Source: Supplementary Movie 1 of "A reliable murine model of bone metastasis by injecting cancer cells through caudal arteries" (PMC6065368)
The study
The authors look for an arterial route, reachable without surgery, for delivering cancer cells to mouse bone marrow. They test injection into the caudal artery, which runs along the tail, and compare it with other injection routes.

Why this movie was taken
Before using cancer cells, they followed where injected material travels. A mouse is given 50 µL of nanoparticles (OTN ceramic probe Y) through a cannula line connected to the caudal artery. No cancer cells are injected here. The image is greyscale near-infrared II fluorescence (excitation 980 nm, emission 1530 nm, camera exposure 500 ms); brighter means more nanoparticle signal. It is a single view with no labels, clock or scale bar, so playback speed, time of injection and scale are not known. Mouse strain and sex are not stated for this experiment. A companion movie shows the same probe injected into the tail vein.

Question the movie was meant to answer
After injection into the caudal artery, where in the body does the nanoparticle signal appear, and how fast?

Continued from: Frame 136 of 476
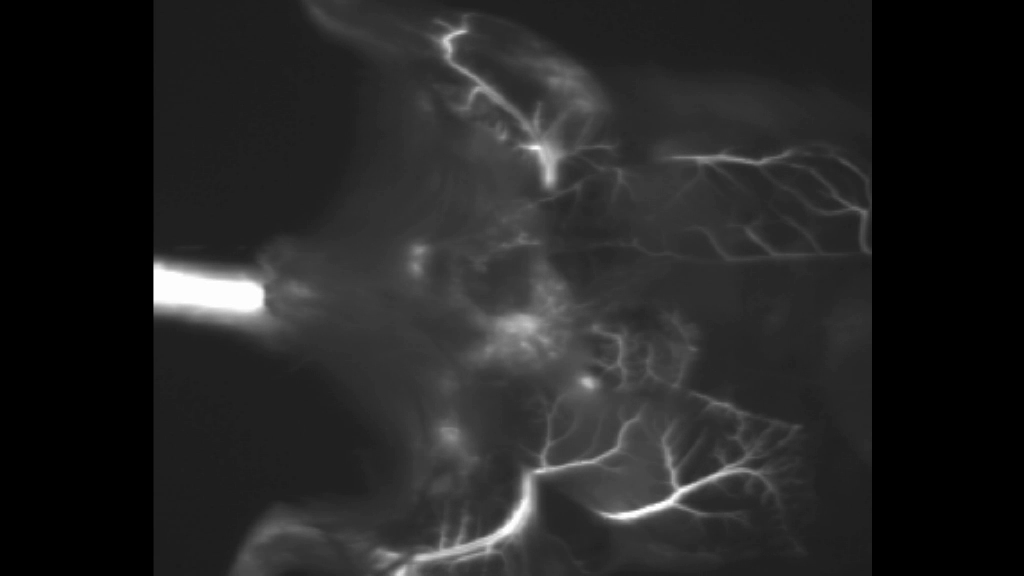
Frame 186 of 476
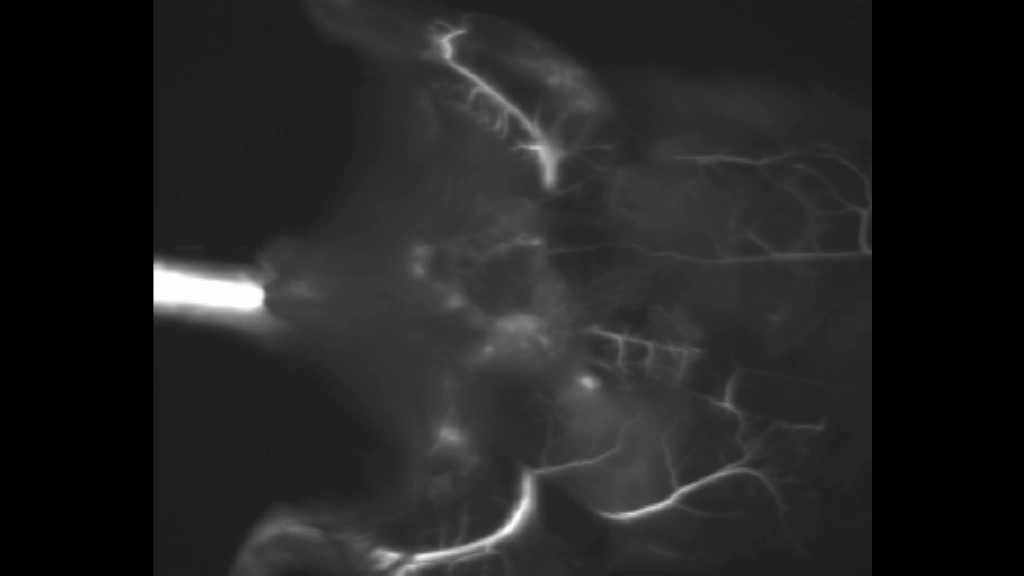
The hind-limb circulation is in late washout: the superficial veins are losing nanoparticles while slower beds empty through smaller collecting routes. In both epigastric territories most branches dim steadily, those near the groin most, as their upstream capillaries run out of probe. Beside the midline bed, small branches that looked separate at frame 136 now join a common straight vessel like rungs on a rail, and farther headward a short new spur grows from a fading junction toward the midline. On the opposite side, the vessel beside the midline completes its headward filling and becomes more continuous as its side branches fade. The rail roughly mirrors it, so each side may have its own lengthwise vein draining headward.

The limb veins hold their signal better, still fed by distal tissue. A diffuse glow begins to grow on both sides of the abdomen and between them while the overlying vessels dim, so scatter from them is unlikely. Its spread well beyond the territories first filled favours probe returning in recirculated blood. The headward glow has not strengthened, and marrow retention remains unproven.

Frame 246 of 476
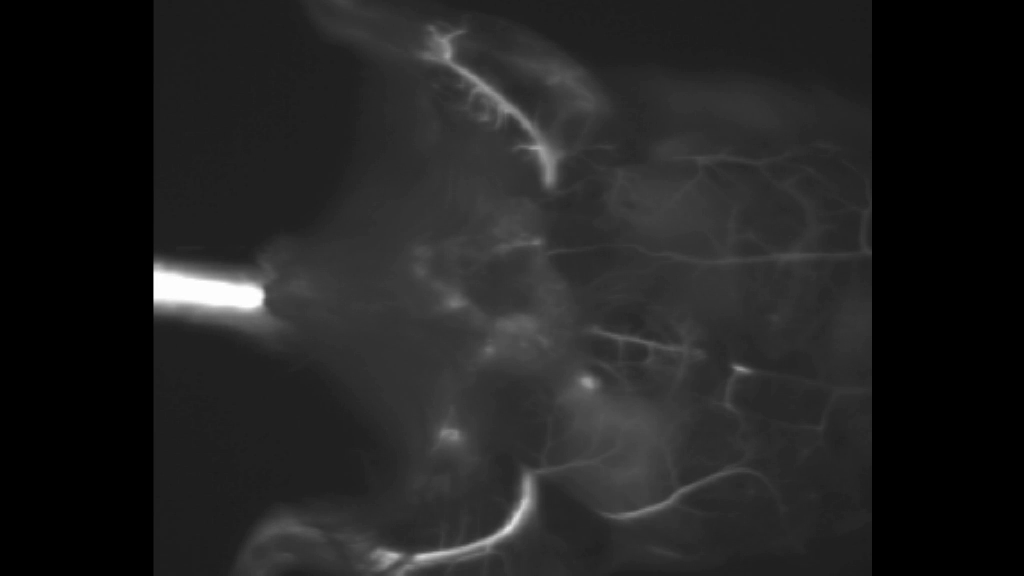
The second outlet is now receiving late nanoparticles from the larger epigastric territory too. In the short spur seen at frame 186, the junction fades while signal gathers at the midline-facing bend and starts to stretch along a lengthwise vessel, somewhat farther headward than groinward. The thin vessel ahead of it is only faintly lit. A neighbouring branch also extends past its former end in a step and runs headward. This slow transfer fits sluggish venous blood crossing connections toward thoracic veins, although spread in both directions from the bend suggests a nearly stagnant stretch, and a shallower course there could exaggerate its brightness.

The nearby rail-like vessel outlasts most of its rungs, as expected of a collector whose tributaries are emptying. The thigh veins fade only slowly, and more small branches appear at the far end of one, so distal tissue probably still feeds them.

Diffuse glow has grown further on both sides as overlying vessels dim, and the headward edge of the trunk has brightened again. Probe appearing so widely, including far from the first-filled beds, makes recirculation the likeliest source. The tissues remain unidentified, and marrow retention unproven.

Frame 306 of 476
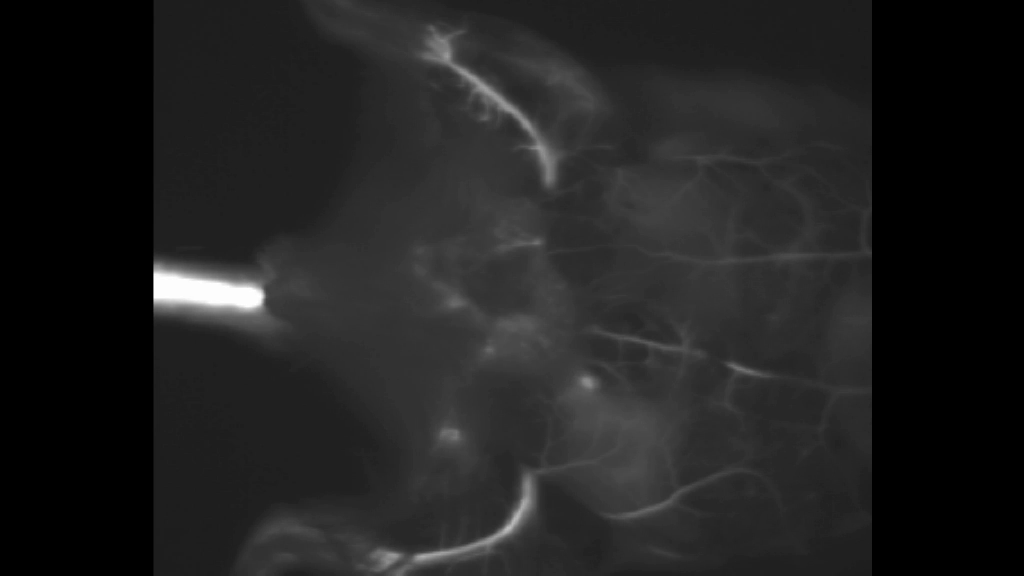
The second outlet is still moving nanoparticles, but very slowly. In the larger epigastric territory, the bright segment at the spur's bend lengthens steadily, mostly headward into the thin vessel ahead but also a little back toward the groin, while the branch feeding it and a cross-link to its neighbour fade. Gradual spread with upstream dimming favours probe entering a sluggish vein from the side over a bend that merely looks bright because it is shallow. The two-way spread suggests nearly still blood there, with a weak headward bias. The spur also lines up with the rail-like vessel, so the two may be parts of one longitudinal vein, with the gap between them deeper or filled with probe-poor blood.

The opposite vessel beside the midline thins on its groin side but persists headward, where faint side branches now show, consistent with continued drainage toward the thorax. The rail's rungs keep fading, as do small tributaries of one thigh vein.

One thigh vein holds nearly steady while the other has dimmed by about a fifth, so their distal beds are clearing at different rates. The diffuse glow largely persists, as expected if probe remains in circulating blood, but marrow retention is not established.

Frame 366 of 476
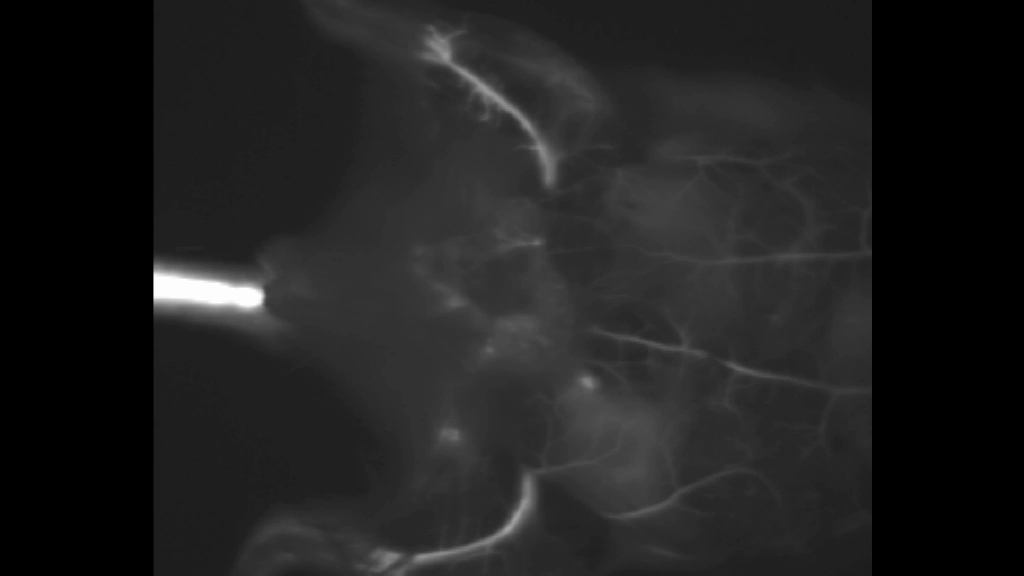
The second outlet on the larger-territory side now appears to be one continuous vein. The dark gap between the rail-like vessel and the spur closes gradually: a thin line grows back from the spur's bright segment toward the rail, the stretch nearest the rail filling last and most weakly, while the rail's end brightens a little to meet it. Over the same period the bright segment dims and its headward continuation brightens. A merely deeper stretch would have stayed dim, so the gap noted at frame 306 was more likely probe-poor blood. Spread toward the rail does not fit simple through-flow from rail to spur; slow mixing in nearly still blood, with a headward drift beyond the bend, fits better. Recirculated probe could also help even the contrast out.

The branch joining at the bend keeps fading, as do the last rungs and the groin-side stretch of the opposite vessel beside the midline, so late washout continues. The thigh veins dim slightly and the diffuse glow hardly changes, suggesting lingering probe in distal beds, deep tissue or circulating blood. The tail remains saturated over a slowly narrowing core, indicating retained probe without showing flow. Marrow retention remains unresolved.

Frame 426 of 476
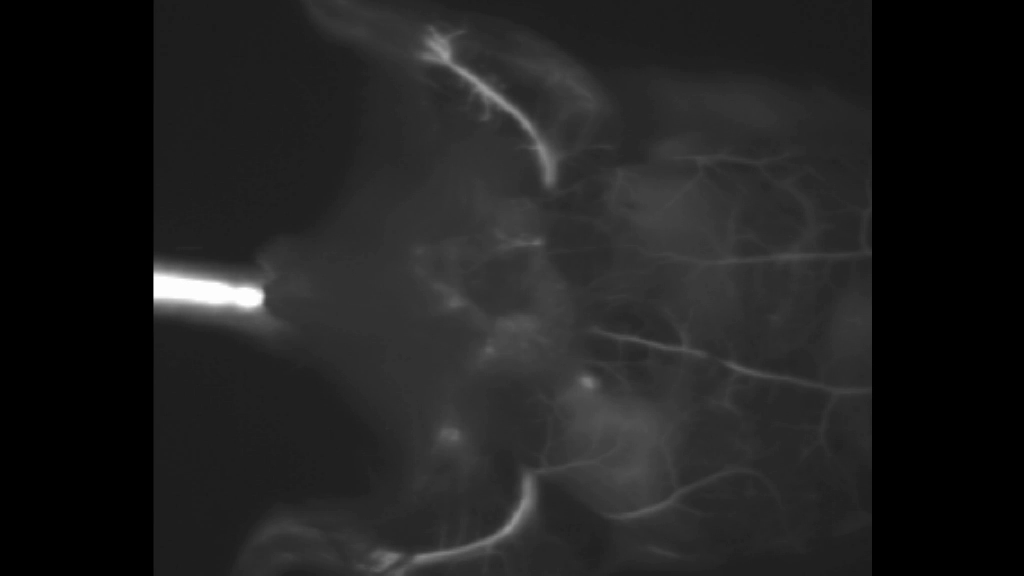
The hind-limb circulation has settled into a slow plateau: no new vessel fills, and nanoparticles decline only slightly in the vessels already visible. The groin-side stretch of the vessel beside the midline and the fine side branches in both epigastric territories fade a little more. Meanwhile the headward vein of the larger-territory side keeps its continuous course and the thigh veins dim only marginally. The rapid first pass is therefore over, and what remains is probably a mixture of slow venous drainage and probe now diluted through the circulating blood. Very sluggish or stalled flow in some veins would look similar, because an evenly filled vessel gives no moving front to follow.

The speckled midline bed and the diffuse glow on both sides of the abdomen persist as the fine vessels over them fade, which favours probe in deeper tissue or blood over scatter from those vessels. The tail, still saturated but no brighter, gives no sign of a second injection pulse. Retention in marrow remains unresolved.

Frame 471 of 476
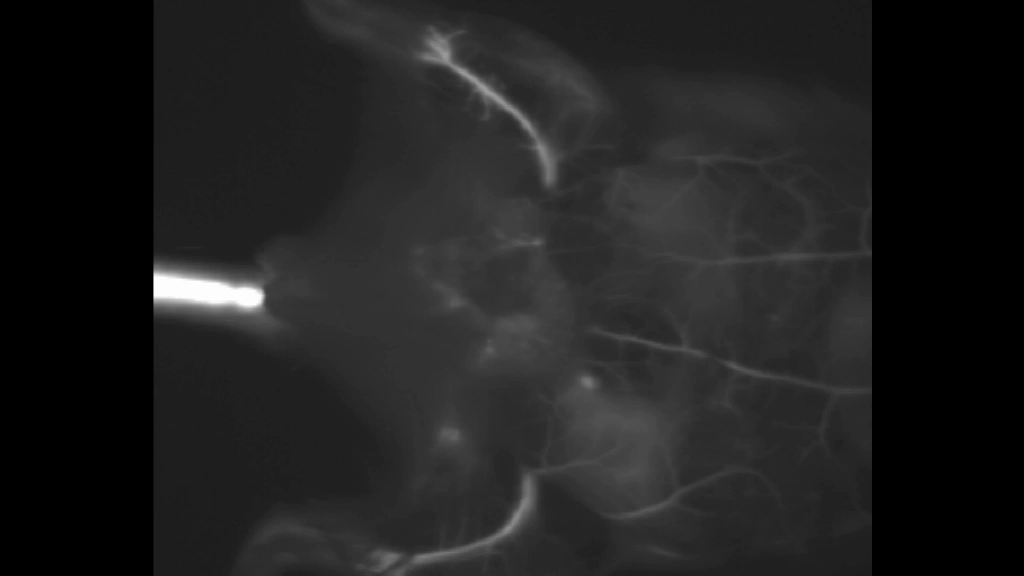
The hind-limb circulation holds its plateau to the end of the movie: the thigh veins, the headward vein and the fine abdominal branches keep their courses and nearly the same brightness, and no vessel newly fills or empties. Nanoparticle entry into the visible vessels and loss from them are therefore nearly balanced, most likely because probe has mixed through the circulating blood, although stalled flow in some veins would look the same. The tail is still saturated, though over a much narrower core than during the injection, so some probe has cleared or dispersed while the rest remains there or in the line.

Across the whole movie, the caudal-artery injection reached both groin arteries one camera image after its first faint signal in the tail and filled branching trees on both sides in the next, then passed through a capillary blush into slower venous drainage. That order supports first-pass delivery to the hindquarters. The later, widespread abdominal glow resembles the end state of the companion tail-vein movie, which supports recirculated probe, but its tissues are not identified. Neither lung arrival nor particle retention in marrow can be judged from this view.

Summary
The caudal artery normally carries blood toward the tail tip. A pushed injection must travel against this flow, probably to the lower aorta, where arterial blood can sweep nanoparticles into both iliac arteries. At frame 1 no vessel carries visible probe. The tail channel is faint at frame 16 and saturated at frame 21, when isolated points at both groins already carry probe; branching arterial trees follow on both sides at frame 26. By frames 31–36, probe reaches progressively finer hind-limb and probable superficial epigastric branches. The supply trunks dim from frame 41 as haze grows between twigs, indicating capillary transit by about frame 51. From frames 71–111, tributaries and thigh vessels brighten after their arteries fade, best read as venous return. From about frame 100, veins beside the midline also fill headward. A diffuse abdominal glow and the headward edge of the trunk brighten late, probably from recirculated probe, before a plateau to frame 471. The tail stays saturated, but its core narrows to about a quarter of its peak area, so some probe clears or disperses. Each camera image lasts about five frames, so with the stated exposure five frames represent at least 0.5 s; exact times are unknown.

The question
The movie answers the question largely. Signal appears first in the tail (frame 16), then at both groins (frame 21), then in both hind limbs and the lower abdominal wall (frame 26), with broad filling at frames 31–36. Hind-limb arteries therefore receive probe one to two images after its first trace in the tail, well before draining veins can be recognised. In the companion tail-vein movie, the tail also shows its first trace at frame 16, but the body stays dark until frame 46; limb arteries, gut and abdominal wall then light up nearly together. That six-image delay fits passage through heart and lungs, and its absence here supports direct, first-pass arterial delivery to the hindquarters. Speed in seconds has only a lower bound. Lungs are not visible, and nanoparticles in marrow cannot be distinguished from those in overlying vessels. Cancer-cell behaviour was not tested; in other work, tumours after caudal-artery injection grew often in leg bones and less often in lungs than after intravenous injection (PMC7334391).

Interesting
First, abdominal skin appears to drain through two outlets, groin and headward. In the smaller territory, probe advances headward from each tributary along a vein beside the midline (frames 96–150), so direction there is fairly certain. On the other side, signal spreads both ways from a bend and closes a gap by frame 366, which suggests nearly still blood between the two outlets. Faster imaging with particle tracking or Doppler, and brief occlusion of each outlet, would test this.

Second, the bed near the midline, speckled at frame 91, clears slowly and then holds about a quarter of its peak signal above background from frame 366. Perineal tissue also stays bright in the tail-vein movie, so a richly supplied pelvic or perineal bed filled with circulating probe is likelier than retention peculiar to this route; confidence is moderate. Histology with a perfused vessel label could separate these.

Third, diffuse glow on both sides of the abdomen falls to a minimum near frames 150–160, then rises again as the overlying vessels dim. It ends near the level reached in the tail-vein movie, which favours recirculated probe in fat pads or deeper organs; confidence in the source is moderate, in the tissue low. The headward edge, probably liver, behaves similarly. Three-dimensional imaging, timed blood sampling, and tissue sections after flushing the circulation would help.

